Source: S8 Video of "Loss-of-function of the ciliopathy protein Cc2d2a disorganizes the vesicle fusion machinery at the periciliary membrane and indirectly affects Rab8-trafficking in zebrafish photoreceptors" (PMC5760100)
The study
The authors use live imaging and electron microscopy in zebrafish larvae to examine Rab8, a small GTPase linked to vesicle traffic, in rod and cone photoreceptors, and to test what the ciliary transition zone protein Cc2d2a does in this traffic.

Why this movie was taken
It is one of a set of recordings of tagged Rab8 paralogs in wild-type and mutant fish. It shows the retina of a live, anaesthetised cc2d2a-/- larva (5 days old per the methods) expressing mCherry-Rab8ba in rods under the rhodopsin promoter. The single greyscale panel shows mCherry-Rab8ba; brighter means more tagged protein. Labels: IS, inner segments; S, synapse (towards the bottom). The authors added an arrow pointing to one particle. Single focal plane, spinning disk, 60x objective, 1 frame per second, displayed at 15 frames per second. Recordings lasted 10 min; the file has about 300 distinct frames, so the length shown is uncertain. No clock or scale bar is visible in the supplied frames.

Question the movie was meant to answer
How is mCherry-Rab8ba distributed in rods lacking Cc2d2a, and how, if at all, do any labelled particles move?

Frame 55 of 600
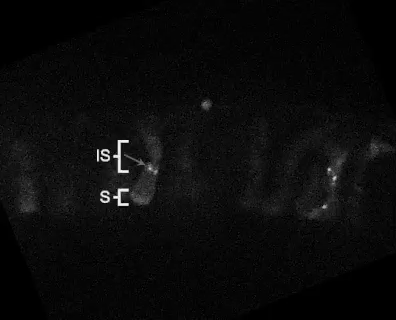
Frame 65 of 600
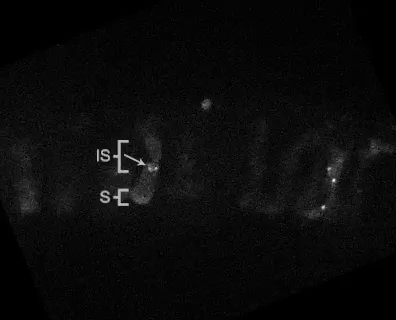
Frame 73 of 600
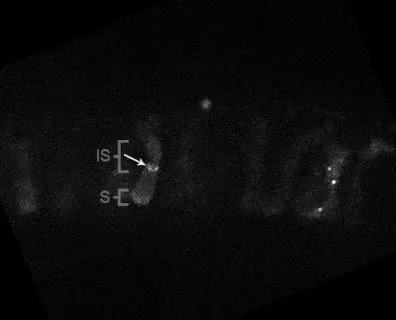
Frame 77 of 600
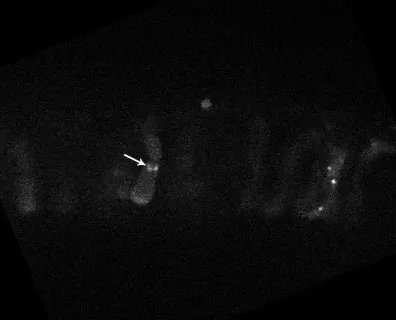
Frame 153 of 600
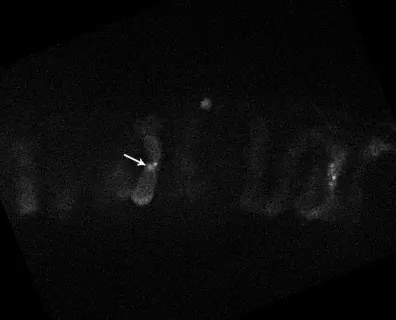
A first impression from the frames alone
Outbound carriers appear to use two diverging routes to the synaptic side. Frames show the early carriers (frames 35-77) curving inward beneath the dim oval, probably the nucleus. The later carrier (frames 381-411) goes down the opposite margin, and at the same depth it lies clearly to that side of the early track. The slow drift seen in the apical round body goes the other way, so drift does not produce the offset. My notes treated the shuttling as one path. At its far point the late punctum lies on dark background, off the bright cytoplasm. Inference: the rod has two microtubule bundles or a forked track, possibly with different destinations (terminal versus a lateral process). Alternatively the late particle belongs to an overlapping neighbour.

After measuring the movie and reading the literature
Rab8 particles leave one stalk by two paths
In one living fish rod cell, Rab8-labelled particles leaving the same narrow stalk toward the synapse follow two separate lines about nine pixels apart; one normal rod shows a similar pattern, so the fork is real but is probably ordinary cell layout.

What cannot be settled comes first: with one plane and no membrane or microtubule label, this movie cannot prove that both lines lie in one cell or that they are microtubules.

The offset itself is real, in one of one rod. Two early Rab8ba carriers leave the inner-segment stalk and curve inward under the dim oval; the first turns back near frame 75, and the second, leaving at frames 43-47, joins it. About 300 frames later another punctum leaves the same stalk, veers to the opposite side, returns, repeats the same line, and returns again. The cell drifts left by 3-4 pixels, so correction widens the gap: at equal depth the early outward line is at x=329.3 and the late one at 338.5 and 337.7. At 210 nm per pixel, unverified for this file, that is close to 2 um.

A single path that moved is unlikely. The bright strand below the late particle stayed within about a pixel. A dim spot held the same right-hand place at frames 128-136; only 1 of 780 control positions gave a comparable event. Yet the two routes were never seen in use together, so one flexing microtubule is not excluded, and the first carrier returned 2-3 pixels inside its outward line.

Two of the reader's details fail. The late particle lies on a dim shoulder of label, not on dark background. It turned back on both trips, so separate destinations have no support.

The pattern is not confined to the mutant. One wild-type rod in S6 shows a punctum moving down the left side of a nucleus in frames 1-107 and another on the right side in frames 207-221, 8-9 pixels apart. This is one clear pair among 17 moving tracks; S4 gave none, and S7 could not be assigned to cells. The left punctum was not seen leaving the stalk, and the mutant's lines both lie on one side of the visible oval, so the match is partial. I infer that carriers have several lines through the cytoplasm around the nucleus. The main rival, at about 25%, is an overlapping neighbour.

The paper reports shuttling over the whole cell, infers microtubules, and plots more lateral movement of Rab8ba in mutants; the figures I viewed map no routes. Cargo switching and reversing on branching microtubules is already shown in zebrafish hair cells. This is a modest example of expected behaviour.

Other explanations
1) The late particle runs in an overlapping neighbour: about 25%. For: dim cytoplasm at x 335-360 on that side. Against: common stalk within a few pixels. Untestable here.
2) One track that bent between the two periods: about 7%. For: the two well-tracked routes were used at different times, never together. Against: the bright strand kept its place and the right tip was occupied at frames 128-136, 40 frames after the left route was used. A flexing single microtubule inside a fixed strand is not excluded.
3) Drift or display artefact: under 3%. Correction increases the gap.

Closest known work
Nearest: PMC12286606 (passages read): in zebrafish hair cells ribbon precursors move both ways on labelled microtubules, switch between neighbouring ones, stall and reverse in a branching network. Same kind of behaviour; differs in cell, cargo and in having the microtubule label. What is left as new: two mapped lines for Rab8 particles in one rod.
PMC5760100 (source, passages read): same particles, shuttling and lateral component quantified; no branching.
PMC4617701 (passages read): Rab8a puncta in zebrafish photoreceptors and a dynein model; no tracks in passages read.
PMC3879297 (passages read): trafficking markers in zebrafish cones; no particle tracks in passages read.
PMC12250476 (passages read): polarised microtubules in photoreceptors, reaching the terminal.
PMC3555742 (not opened, listed): abstract on live imaging of Rab8 in cc2d2a mutants; could contain more. Six searches listed no paper on forked routes in photoreceptors by title or opening.

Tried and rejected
Drift as cause: rejected, correction widens the gap. Repeated consecutive frames: none. Bodily shift of the strand: not seen. Chance bright spot at the right tip: 1 of 780 controls. Late punctum on dark background: rejected. Faint peaks near the left route at frames 277-290 and 349-379: no event in the test, not used. Continuity of the stalk punctum: 19 gaps and possible swaps in the cluster, so I do not claim the late carrier is the early resident. Broad projections of S4 and S7: cell assignment ambiguous, not counted. First drift script failed and was replaced.

